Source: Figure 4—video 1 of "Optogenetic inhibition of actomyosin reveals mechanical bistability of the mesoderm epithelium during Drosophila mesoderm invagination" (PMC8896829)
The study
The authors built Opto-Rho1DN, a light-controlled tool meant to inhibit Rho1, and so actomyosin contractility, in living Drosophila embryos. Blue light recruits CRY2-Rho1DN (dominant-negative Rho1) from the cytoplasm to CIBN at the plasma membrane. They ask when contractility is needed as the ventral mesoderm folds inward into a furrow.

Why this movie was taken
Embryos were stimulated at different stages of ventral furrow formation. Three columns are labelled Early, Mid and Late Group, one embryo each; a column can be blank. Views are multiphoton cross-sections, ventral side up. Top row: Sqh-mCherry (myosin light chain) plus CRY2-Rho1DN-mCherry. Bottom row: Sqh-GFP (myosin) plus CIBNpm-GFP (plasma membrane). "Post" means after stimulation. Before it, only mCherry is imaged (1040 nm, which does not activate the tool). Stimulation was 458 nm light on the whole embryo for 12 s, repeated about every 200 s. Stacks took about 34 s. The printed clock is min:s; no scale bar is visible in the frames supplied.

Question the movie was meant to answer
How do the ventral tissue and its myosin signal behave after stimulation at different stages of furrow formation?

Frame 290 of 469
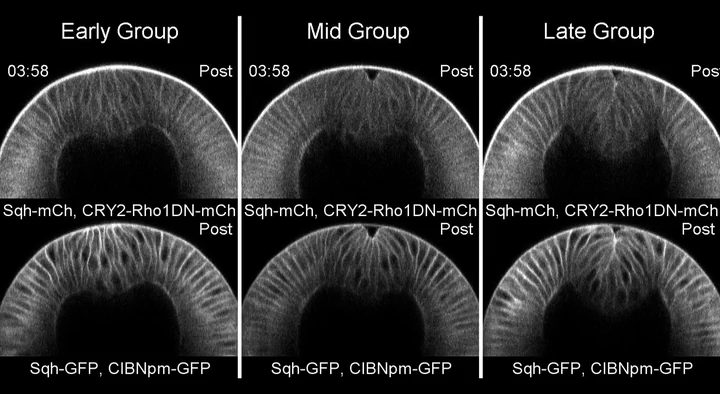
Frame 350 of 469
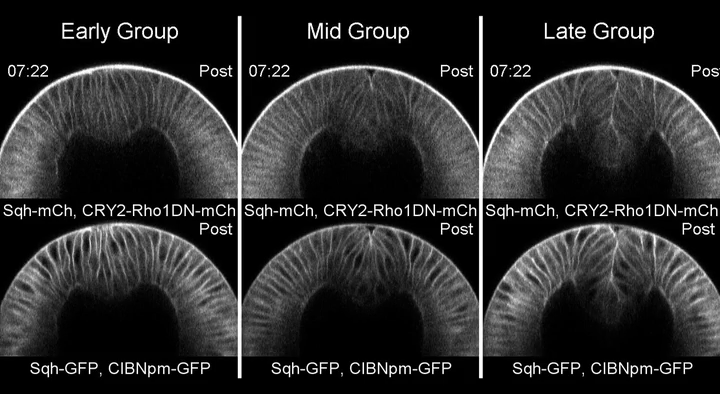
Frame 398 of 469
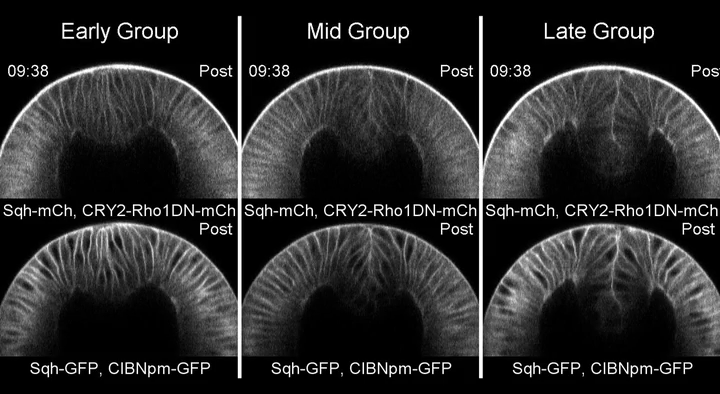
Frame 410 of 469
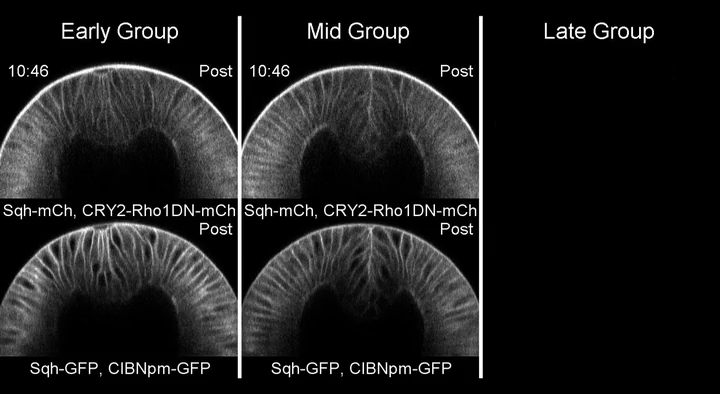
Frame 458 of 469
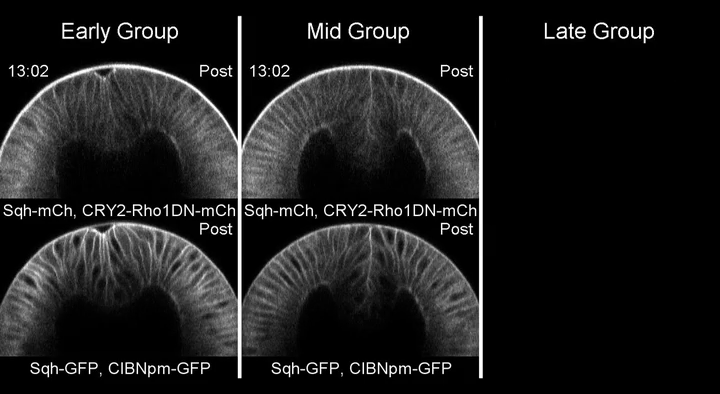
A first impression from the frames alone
Relaxation looks incomplete: a cluster of narrow, closely packed cells persists, and the second notch forms at about the same place as the first. After the dent flattens, a tight group of bright, closely spaced lateral membranes remains near the original dent through 09:38. The new notch opens over roughly that region. Inference: some cells may keep a constricted shape or residual apical organization without surface curvature, acting as a geometric memory that seeds renewed bending. Cell identity has not been tracked.

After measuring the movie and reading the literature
Midline cells stay narrow, then refold there
In one fly embryo whose contraction was switched off early in folding, the dent flattened but the cells beneath it widened only partly, and a new dent later opened at the same place; the paper already reports the partial relaxation and the delayed refolding, while a causal link between them is untested.

The deciding tests could not be run: no cell was followed from the first dent to the second, and apical area was not measured. What follows is one embryo in one plane.

Blue light removes Rho1-dependent contractility and the shallow ventral dent vanishes. Beneath it, gaps between neighbouring membranes went from 4.2 px at 0:34 to 5.9 at 2:16, mostly 5.0-5.8 until 9:38, then 4.2 at 11:54. From 5:06 to 9:38 the cluster was narrower than both immediate neighbours in 8 of 8 images at the default setting and 7 of 8 at the worst. Its size depends on method: 26-49% narrower by medians, about 22% by means against all neighbours. Around 2:16-4:32 the difference nearly disappears on some sides. Earliest mCherry images show no clear cluster, which weakly suggests the narrowness is left over from constriction; that channel is unreliable late.

The first dent lay at 102.3-102.6 px in its two clear GFP images and the second at 102.2-103.4 px. This is about 15 px from the yolk-cavity midline, but the patterned midline can be tilted, as Fig 9c shows. Patterning alone could place both dents.

Whether the same cells are involved is open. The membrane pattern held in 17 of 19 steps but failed at 1:08-1:42 and at 6:14-7:22, where flanks still matched. Apical GFP rose at 9:38, in one image before the dent was clear; mCherry did not follow until 13:02. GFP also marks membrane, so myosin return is not shown here.

The source paper carries the stronger evidence. Segmentation of three Early embryos found less relaxation in mid cells 1-3 than in side cells 4-6, though cell 6 looks like an exception. Five of eight Early embryos refolded, with modest apical myosin return. Its stills show narrow midline cells before a late furrow. A non-refolding embryo also seems to keep narrow cells, which counts against narrowness being sufficient. An earlier optogenetic study likewise saw mixed constricted and relaxed cells.

So both halves of the observation are real here and largely reported already. The simplest account is uneven relaxation followed by renewed, patterned contraction with help from ectodermal compression (inference, about 75%). What is left as new is the position match in one embryo; that leftover narrowness steers the second fold is untested (about 12%).

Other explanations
1. Geometric memory: residual narrow cells seed the second dent. The needed tests, 3D tracking and residual area in refolding versus non-refolding embryos, cannot be run on these files. FOR: 1 of 1 co-location; embryos stimulated before or at the onset of constriction make no furrow in the published panels. AGAINST: a published Type 1 Early embryo seems, by eye, to keep narrow cells near its former furrow without refolding; identity fails at 2 of 19 image steps. About 12% as main cause.
2. Dorsoventral patterning sets both positions. FOR: the midline is the normal furrow site (established knowledge); Fig 9c shows a tilted midline in an Early embryo, so 15 px off the image axis is unremarkable. AGAINST: does not explain persistent narrowness. About 70% as the reason for equal position; overlaps with the best explanation.
3. Cells were always narrow, so relaxation was complete. FOR: no GFP before stimulation. AGAINST: early mCherry spacing shows no clear cluster, weakly. About 10%.
4. Drift, splice or plane change. FOR: pattern breaks at 1:08-1:42 and 6:14-7:22. AGAINST: flanks stay at 0.91-0.94 there; the cluster is present on both sides of the later gap. About 5%.
5. Incomplete Rho1 inhibition between pulses lets myosin return. FOR: pulsed light; recruitment reverses in the dark. AGAINST: the authors report persistent membrane localization. Untested, about 20% as a contributor.

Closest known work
PMC8896829 (source, opened, relevant parts): same uneven relaxation and delayed refolding. Left as new: only same-position measurement, in 1 embryo, and the untested memory idea.
PMC4683098 (opened, passages): optogenetic PI(4,5)P2 depletion reverses invagination with alternating patches of constricted and relaxed cells. Same: uneven relaxation. Differs: tool, 5 min window, no same-site refolding in the passages read.
PMC8061695 (opened, passages): review of partly irreversible cell shape change; general idea only.
PMC9081377 (opened, passages): ectoderm contribution to invagination; does not test this in the passages read.
PMC7403717 (not opened, abstract opening only): spectrin and ratcheting of apical constriction.
PMC12724603 (not opened, abstract opening only): vertex model of mechanical memory.

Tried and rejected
A first dent detector caught nuclei (centroids 139-155 px); redone with a local window. Peak counts in broad zones were too coarse, so spacing was measured, then repeated over depths and thresholds, which reduced the effect size. Pattern matching could not carry identity through 2 of 19 steps. mCherry did not confirm early myosin return, and its spacing is unreliable late. The first continuity output was truncated and rerun. Figure 1-video 2 is too short and oblique.

